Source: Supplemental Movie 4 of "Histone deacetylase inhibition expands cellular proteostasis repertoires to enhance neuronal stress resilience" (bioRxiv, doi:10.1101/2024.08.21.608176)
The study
The authors use PVD, a highly branched sensory neuron of C. elegans, to test how neurons cope when membrane trafficking or protein folding is disturbed. They combine loss of RAB-10 (a recycling-endosome protein) with loss of SIN-3 (a scaffold of histone deacetylase complexes).

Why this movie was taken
To follow RAB-11.1, a marker of another type of recycling endosome, in living, levamisole-anaesthetised L4 hermaphrodites. The only signal (grey) is GFP fused to endogenous RAB-11.1, switched on in PVD. Three stacked panels, labelled in the frames: wild type (top), sin-3 mutant (middle), rab-10 sin-3 double mutant (bottom). Each is a different animal, showing the PVD cell body and the proximal primary dendrite at a single focal plane (spinning disk, 100x); secondary dendrites branch off the primary dendrite. Anterior is left, dorsal is up. Images were acquired every 200 ms; no clock is printed, and the file appears to repeat frames (600 frames). Scale bar 5 µm.

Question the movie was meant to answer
Where are the RAB-11.1 puncta in each genotype, and how, if at all, do they move?

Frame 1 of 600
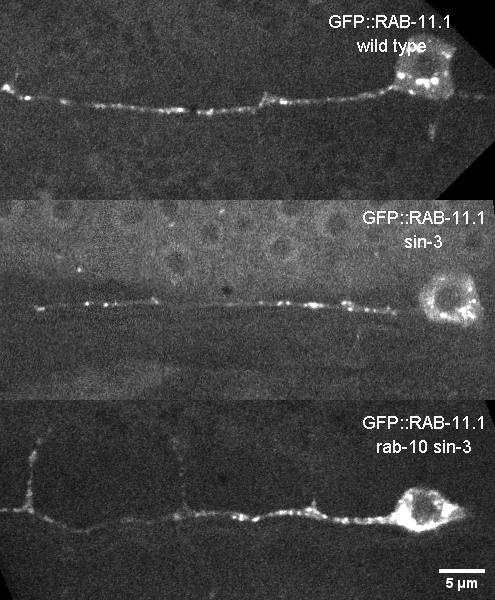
PVD is a mechanosensory and nociceptive neuron whose cell body sends a long primary dendrite along the body, with secondary branches rising from it. RAB-11.1 is a small GTPase that marks recycling endosomes, which return internalised membrane and receptors to the surface. It sits on these membranes when GTP-bound, while an inactive pool is cytosolic, so puncta probably report endosomes or clusters of them, and diffuse signal a mix of cytosol and unresolved vesicles. In other work, PVD's anterior dendrite has mostly minus-end-out microtubules, so dynein can carry cargo outward and kinesins back. The movie asks whether losing SIN-3, alone or with RAB-10, alters where these endosomes sit and how they travel.

At the start, all three neurons carry RAB-11.1 compartments in both soma and dendrite. Each soma excludes the marker from its nucleus; in wild type and sin-3 it holds discrete bright clusters in the surrounding cytoplasm. Wild-type puncta line much of the dendrite, whereas sin-3 puncta look more separated, partly perhaps because of focus. In the rab-10 sin-3 neuron the perinuclear signal is so dense it saturates, and puncta extend into secondary dendrites and gather near branch bases. That hints at somatic accumulation, but one animal each and unknown display scaling forbid firm comparison. Motility cannot yet be judged.

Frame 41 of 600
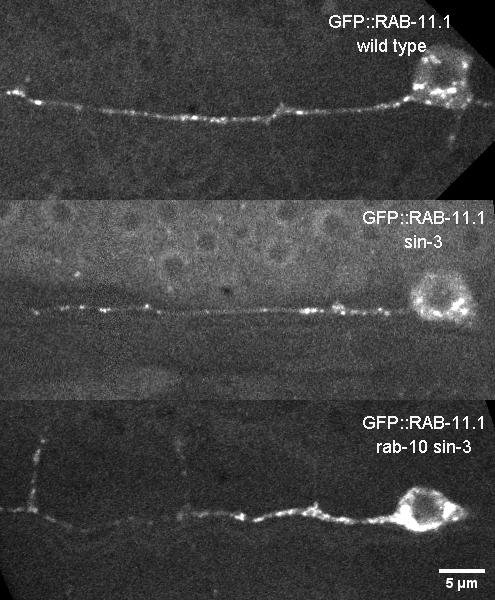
RAB-11.1 endosomes already fall into two classes, parked and travelling. Over these eight seconds most larger compartments hold their place within each neuron, while dimmer puncta slide past them along all three primary dendrites, mainly away from the soma. In wild type one crosses about 7 µm of distal dendrite at roughly 1 µm/s, and another leaves the branch-stub region in the same direction. In sin-3 a faint one covers about 10 µm in 5 s. In rab-10 sin-3 one moves out at about 0.8 µm/s. One-way travel past stationary neighbours fits motor transport and cannot be drift or focus. Other work found mostly minus-end-out microtubules in this dendrite (PMC4669152), so dynein is the likely outward motor, though nothing here reports it.

The wild-type neuron is also carried about 1.4 µm posteriorly with its tissue; soma, branch stub and parked puncta shift together. The dark gap in its dendrite was not a break in endosomes, because it stays fixed as the neuron moves away. The rab-10 sin-3 soma stays densely loaded, and its distal primary dendrite dims, probably from focus.

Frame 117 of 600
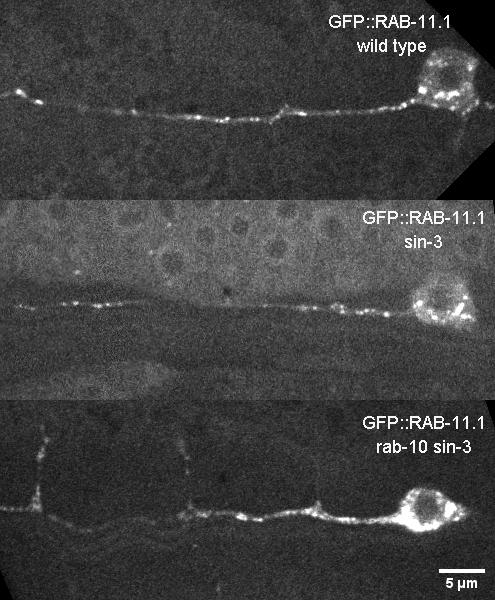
RAB-11.1 endosomes switch between waiting and running. In wild type a punctum that had sat still in the distal dendrite sets off outward about six seconds into this 15 s interval, and covers about 11 µm at 1.15 µm/s. Its parked neighbours and the somatic clusters stay put, so a motor probably engaged one endosome among many held ones. Below the wild-type soma, a bright punctum climbs about 2.5 µm along the ventral process in 4 s and reaches the cell body. If this process is the axon, whose microtubules are plus-end-out in other work (PMC7375809), dynein could also drive that return.

In sin-3 a faint punctum leaves the branch-like site and runs about 12 µm outward at nearly 2 µm/s, so that site is not purely a resting place. The bright cluster just anterior to it dims and spreads, but the dendrite also bends and fades with its tissue, so tilt through focus could explain that part.

The rab-10 sin-3 soma remains saturated, hiding movement there. RAB-11.1 stays at its branch bases, and an outward run in the distal primary dendrite finishes. That dendrite fades and then reappears all at once, which supports focus rather than endosome loss.

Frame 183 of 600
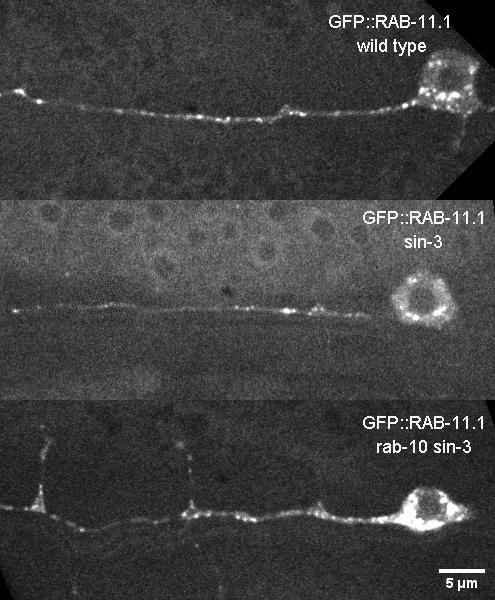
RAB-11.1 endosomes enter a secondary dendrite of the rab-10 sin-3 neuron. Just after the middle branch base comes into sharp focus, a small punctum rises from it and moves about 5 µm up the branch in 4 s, at 1.3 µm/s, passing a parked punctum that does not move. Along the primary dendrite another travels about 6 µm toward the same base at roughly 0.65 µm/s. The base therefore looks like a junction where cargo arrives and is sent into the branch, as well as a place where RAB-11.1 collects.

In wild type most puncta and the somatic clusters persist. One endosome makes a short outward run of about 4 µm near the soma, while another in the distal dendrite begins drifting slowly back toward the soma, so both directions are used. A faint process below the soma becomes clearer, probably the axon.

The sin-3 tissue moves about 2 µm anteriorly midway through the interval and changes depth, leaving a perinuclear ring of RAB-11.1. The cluster anterior to the branch-like site is bright again, which supports tilt as the cause of its dimming. A punctum also runs outward through the distal dendrite at about 1.2 µm/s.

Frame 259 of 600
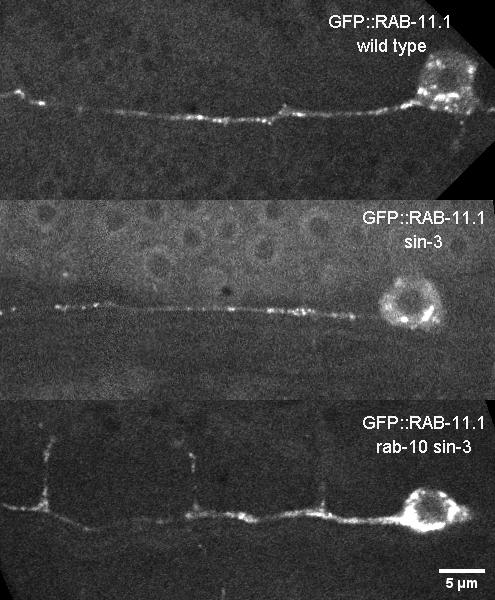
The rab-10 sin-3 neuron delivers RAB-11.1 endosomes into its middle secondary dendrite, one after another. The first leaves the base early in these 15 s and climbs about 5 µm at 1.5 µm/s. A much brighter one then separates from the base, covers nearly 4 µm in 3.4 s, stops beside a parked punctum for about 3.5 s and moves on a further 1.6 µm. The base itself barely moves, so this is transport along the branch, with pauses that may be docking sites. In the third secondary dendrite a punctum moves the other way, toward its base, so branch traffic runs in both directions.

Wild-type endosomes run along the primary dendrite: one goes about 14 µm outward at 1.2 µm/s, and another sets out from next to the soma. In sin-3 a faint punctum covers about 27 µm in 11 s, and another returns almost 8 µm toward the soma at about 1.6 µm/s. Against that traffic, the large sin-3 clusters are carried about 1.3 µm anteriorly with the cell. The cluster by the branch-like site breaks into smaller puncta, through focus or local exchange. The probable wild-type axon fades.

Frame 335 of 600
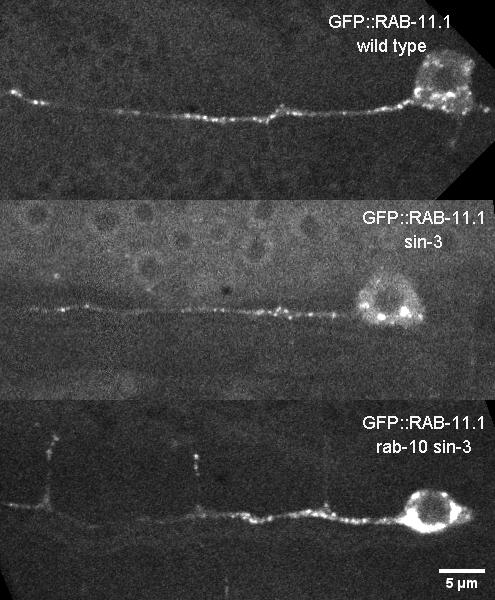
RAB-11.1 endosomes stream outward along the wild-type primary dendrite. The endosome that set out from beside the soma travels about 13 µm farther at some 0.8 µm/s. A second leaves the same stretch and covers a similar distance at 1.2 µm/s, passing the branch stub without entering it. These passages explain why puncta between stub and soma come and go and why the bright spot beside the stub changes shape, while the somatic clusters hold.

In sin-3 the soma, its brightest clusters and the branch-site puncta all shift about 2 µm anteriorly together, so they are parked and carried by the cell. Faint puncta nonetheless run outward past them, one over about 7 µm at 1.6 µm/s and another starting later at about 2.5 µm/s.

In rab-10 sin-3 the middle secondary dendrite now holds a short row of puncta, which recent delivery from its base explains; another short outward move adds to it. In the farthest branch a punctum moves nearly 3 µm toward the base at 0.6 µm/s, and in the third branch the returning one stops just above its base. The farthest base and distal primary dendrite dim abruptly, which favours focus there.

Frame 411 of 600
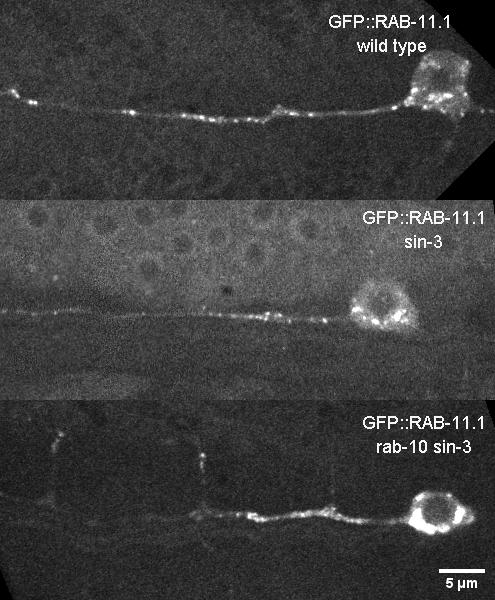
A wild-type RAB-11.1 endosome completes a long trip and parks. It has come about 28 µm from the dendrite next to the soma in 23 s, at 1.2 µm/s, and now stops in the distal dendrite, where a bright punctum appears at a previously faint place. A second follows over nearly 11 µm at similar speed and joins the same stretch, and others are on the way. Repeated stops at one place suggest a local site where endosomes are held, perhaps for fusion or sorting.

In sin-3 a faint endosome crosses nearly 29 µm in under 12 s, and a second covers 16 µm at about 2.4 µm/s. The branch-site puncta and the one nearest the soma merely ride with the cell, less than 1 µm anteriorly. The soma's large clusters resolve into smaller puncta along its ventral side, which a changed optical section could explain.

In rab-10 sin-3 another punctum climbs 3.6 µm up the middle branch at 1.2 µm/s and joins the row there, while the outermost one stays parked. In the third branch a faint punctum descends toward its base. An endosome also starts outward from beside the soma. The distal primary dendrite and farthest base dim, again probably from focus.

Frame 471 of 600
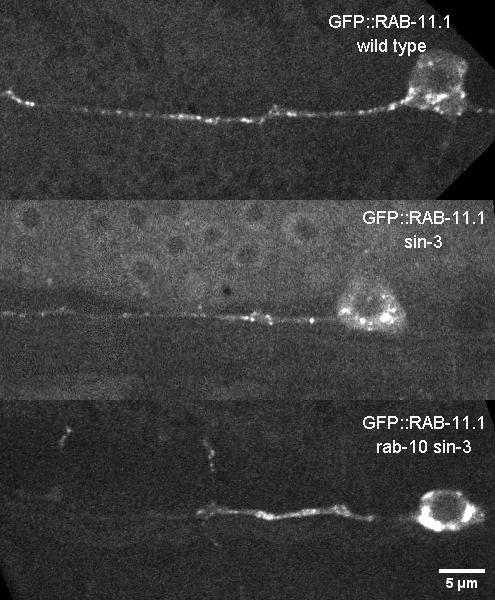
RAB-11.1 endosomes pause and then resume their trips. The wild-type endosome that had parked in the distal dendrite waits about 5 s in all, then leaves outward at close to 1 µm/s, which is why that spot fades. Another finishes a 24 µm run at 1.1 µm/s and parks nearby, while a bright one crosses the branch-stub region more slowly, at about 0.5 µm/s overall. One in the distal dendrite creeps back toward the soma. Mixed speeds and stops suggest endosomes alternate between motor engagement and tethering.

The sin-3 soma, branch-site puncta and the punctum nearest the soma keep their spacing as the cell drifts 1.4 µm anteriorly, so they remain a resident pool. A faint carrier still crosses about 26 µm of primary dendrite in some 8 s, beginning just before the interval.

In rab-10 sin-3 a punctum advances nearly 3 µm along the middle secondary dendrite in 2 s, and the one descending the third branch reaches its base. A slower endosome travels outward from near the soma at about 0.6 µm/s. The whole cell moves posteriorly by about 1 µm, and the stretch beside the soma dims, probably through bending or tilt.

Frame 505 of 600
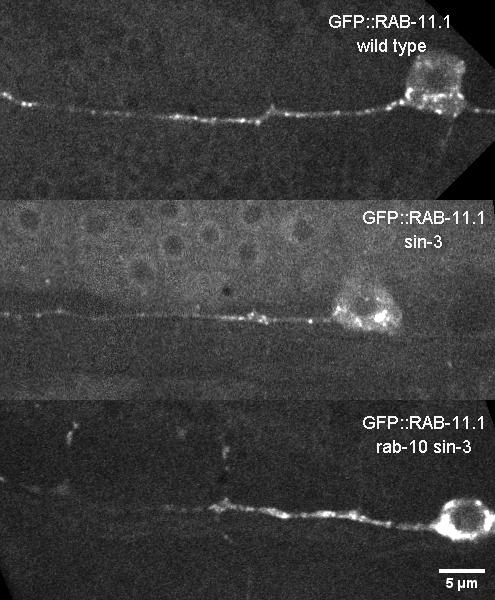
The rab-10 sin-3 neuron is being pulled and tilted with its body tissue, and its RAB-11.1 endosomes ride along. The soma moves nearly 2 µm posteriorly, fastest at the end, when it also drops ventrally as the middle branch base rises. The wavy proximal dendrite straightens, probably under slight stretch, while the order of its clusters is largely kept. The dim stretch beside the soma returns as a continuous RAB-11.1-bearing process as the cell reorients, which supports tilt as the cause of its earlier dimming. This motion hides any slow transport in the primary dendrite, and no fresh run is traceable in the branches.

Transport continues in the other two neurons. In wild type two endosomes from near the soma move outward at about 0.7 and 0.9 µm/s, and the one that had parked distally sets off again near 1 µm/s. In sin-3 faint endosomes run outward past the parked branch-site puncta, one over 12 µm at about 2.7 µm/s and another over 8 µm at 1.8 µm/s. Blurring of the sin-3 somatic puncta is likelier to be focus. The wild-type somatic clusters hold, and the probable axon becomes clearer.

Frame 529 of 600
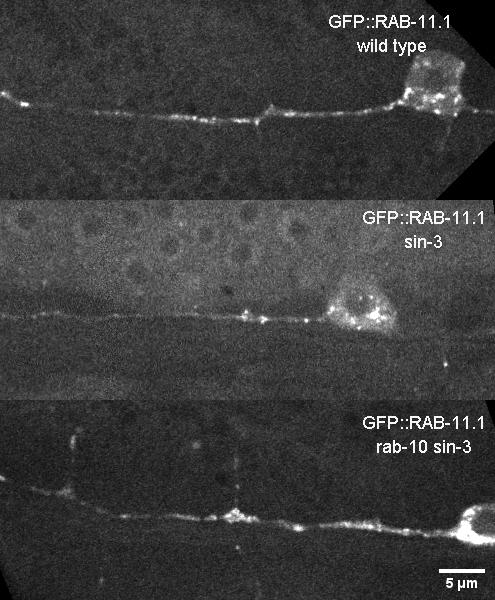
A wild-type RAB-11.1 endosome appears to turn round. A bright punctum that had been running outward halts about 3 µm short of the branch stub, and a punctum leaves that point toward the soma at 0.9 µm/s, covering about 4 µm here. Another endosome passes outward on the same stretch, so the paths cross and identity is probable rather than certain. A reversal would mean that motors of both directions can act on one endosome.

In sin-3 an endosome shoots dorsally along a faint process ventral and posterior to the soma, probably a ventral branch or the axon. It moves about 1.2 µm in 0.6 s, appears in each successive frame, and then stops abruptly and stays bright. Its speed, near 2 µm/s, matches the fast carriers of this neuron's primary dendrite, one of which is running outward now.

The rab-10 sin-3 neuron is still pulled by its tissue. The soma moves about 2 µm posteriorly, the middle branch base about 1.3 µm, and the farthest base much less, so the dendrite is being stretched or tilted. The primary dendrite beyond the middle base comes back into view with its puncta, which supports focus rather than refilling. RAB-11.1 stays at both bases.

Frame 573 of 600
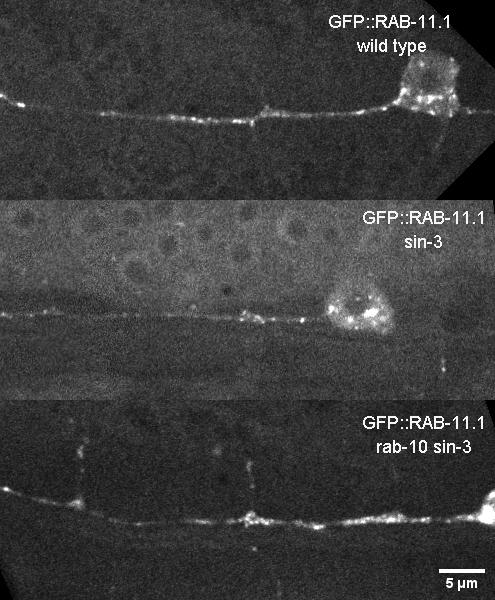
The wild-type RAB-11.1 endosome that had been heading back to the soma turns outward again and runs about 9 µm at 1.1 µm/s. Two changes of direction at one place fit a single carrier on which opposing motors take turns, although exchange between two puncta at a crossing is possible. Another endosome leaves the dendrite next to the soma, moving outward at about 0.6 µm/s. The somatic clusters keep their arrangement as the cell drifts about 0.4 µm anteriorly.

In the sin-3 ventral process the newly stopped punctum shifts slowly dorsally by about 0.4 µm. Then a second punctum appears on its ventral side, and within half a second the bright signal lies farther ventral, with a fainter one left near the dorsal position. The bright one goes on ventrally in small steps, about 0.6 µm in 3 s, with no matching shift of the soma. Having arrived by a fast run, this endosome is probably still coupled to motors, though the two may have exchanged places.

The rab-10 sin-3 neuron is still pulled posteriorly, with the soma partly leaving view. Its middle and farthest bases follow by 1 to 1.6 µm and retain RAB-11.1; the farthest dims and recovers, probably from focus.

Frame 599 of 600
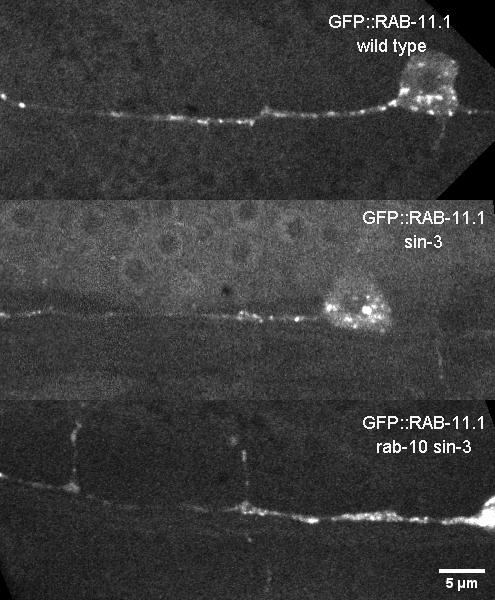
RAB-11.1 endosomes end the recording as a large parked population with a smaller travelling one. In wild type the endosome recently released from beside the soma keeps moving outward at about 0.6 µm/s, the one that had reversed continues outward past the branch stub, and a third creeps toward the soma in the distal dendrite. Somatic clusters and most dendritic puncta hold position around them.

In the sin-3 ventral process the two puncta rearrange once more. The ventral one vanishes from its place, and a streak appears to cross about 2 µm ventrally in roughly a second, leaving a punctum nearly 1 µm beyond the earlier one. That pace resembles the earlier fast run, so a motor-driven step is likely, although the process also becomes longer and fainter as its focus changes.

The rab-10 sin-3 dendrite swings dorsally, by about 1 µm at the middle branch base and 1.7 µm at the farthest. Puncta inside both secondary dendrites shift with their bases, so those still visible are parked. The primary dendrite between them dims as it swings, again favouring focus. RAB-11.1 remains densest in this neuron's soma, though one animal per genotype cannot establish a difference.

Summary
PVD keeps most of its RAB-11.1 recycling endosomes parked in the soma, along the primary dendrite and near branch sites, while a smaller, dimmer set travels between them. Over about 120 s (600 distinct frames at 200 ms) the parked ones move only with their cell. Most traceable runs in the primary dendrite head away from the soma.

- Wild type: endosomes repeatedly leave the dendrite beside the soma and travel outward, typically at about 1 µm/s. One went 28 µm in 23 s, paused about 5 s and left again (frames 278–488). A few moved toward the soma, and one probably reversed twice (frames 437–595).
- sin-3: the neuron drifted about 10 µm anteriorly with its parked branch-site puncta. Faint carriers ran outward at about 2–2.5 µm/s, one over 29 µm in under 12 s (frames 312–370). A few ran inward.
- rab-10 sin-3: the soma stayed densely loaded and was pulled posteriorly, mostly after 80 s. Endosomes moved outward in the primary dendrite at about 0.6–0.8 µm/s. They also climbed repeatedly from the base into the middle secondary dendrite at 1.1–1.5 µm/s (frames 124–438). Dimming of the distal primary dendrite was probably focus.

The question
The movie answers most of it. In every genotype RAB-11.1 puncta occupy the perinuclear cytoplasm and primary dendrite, often near branch sites. They form stable and motile pools, and the motile ones make long runs, mostly outward (for example frames 278–395 in wild type and 180–237 in sin-3).

The clearest difference is in the branches. In rab-10 sin-3, secondary dendrites hold parked puncta and carry traffic: several outward runs in the middle branch, and inward runs in the third (frames 247–263, 400–417) and farthest (312–336). In wild type, at least one secondary dendrite is in focus as a faint diffuse line, yet no punctum travels beyond the stub. Too little of the sin-3 branches is in focus to judge them, apart from short movements in a ventral process (frames 525–588). One animal per genotype, one focal plane and saturation leave frequency and abundance uncompared.

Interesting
1. RAB-11.1 endosomes enter secondary dendrites when both RAB-10 and SIN-3 are missing. RAB-10 is needed to bring DMA-1 and HPO-30 to proximal dendritic membrane (PMC4578882), so RAB-11.1 carriers may take over part of that route. Sure of the movement, unsure of the meaning. A rab-10 single mutant is absent here. Test: image that mutant, co-label DMA-1, and remove RAB-11.1 from PVD.

2. Outward runs look about twice as fast in sin-3 as in wild type. Lost SIN-3 could change motors or adaptors, or only small, fast carriers may be visible in this cell. Sure of the speeds in these two cells if the frame interval is equal, unsure that genotype is the cause. Test: kymographs from many animals, with dynein and kinesin-1 mutants.

3. Endosomes pause at particular sites and then resume. Pauses in the wild-type distal dendrite and beside a parked punctum in the rab-10 sin-3 branch could be sorting stations, tethers or tugs-of-war between motors. Sure of the pauses. Test: image microtubules and motor adaptors together with RAB-11.1.

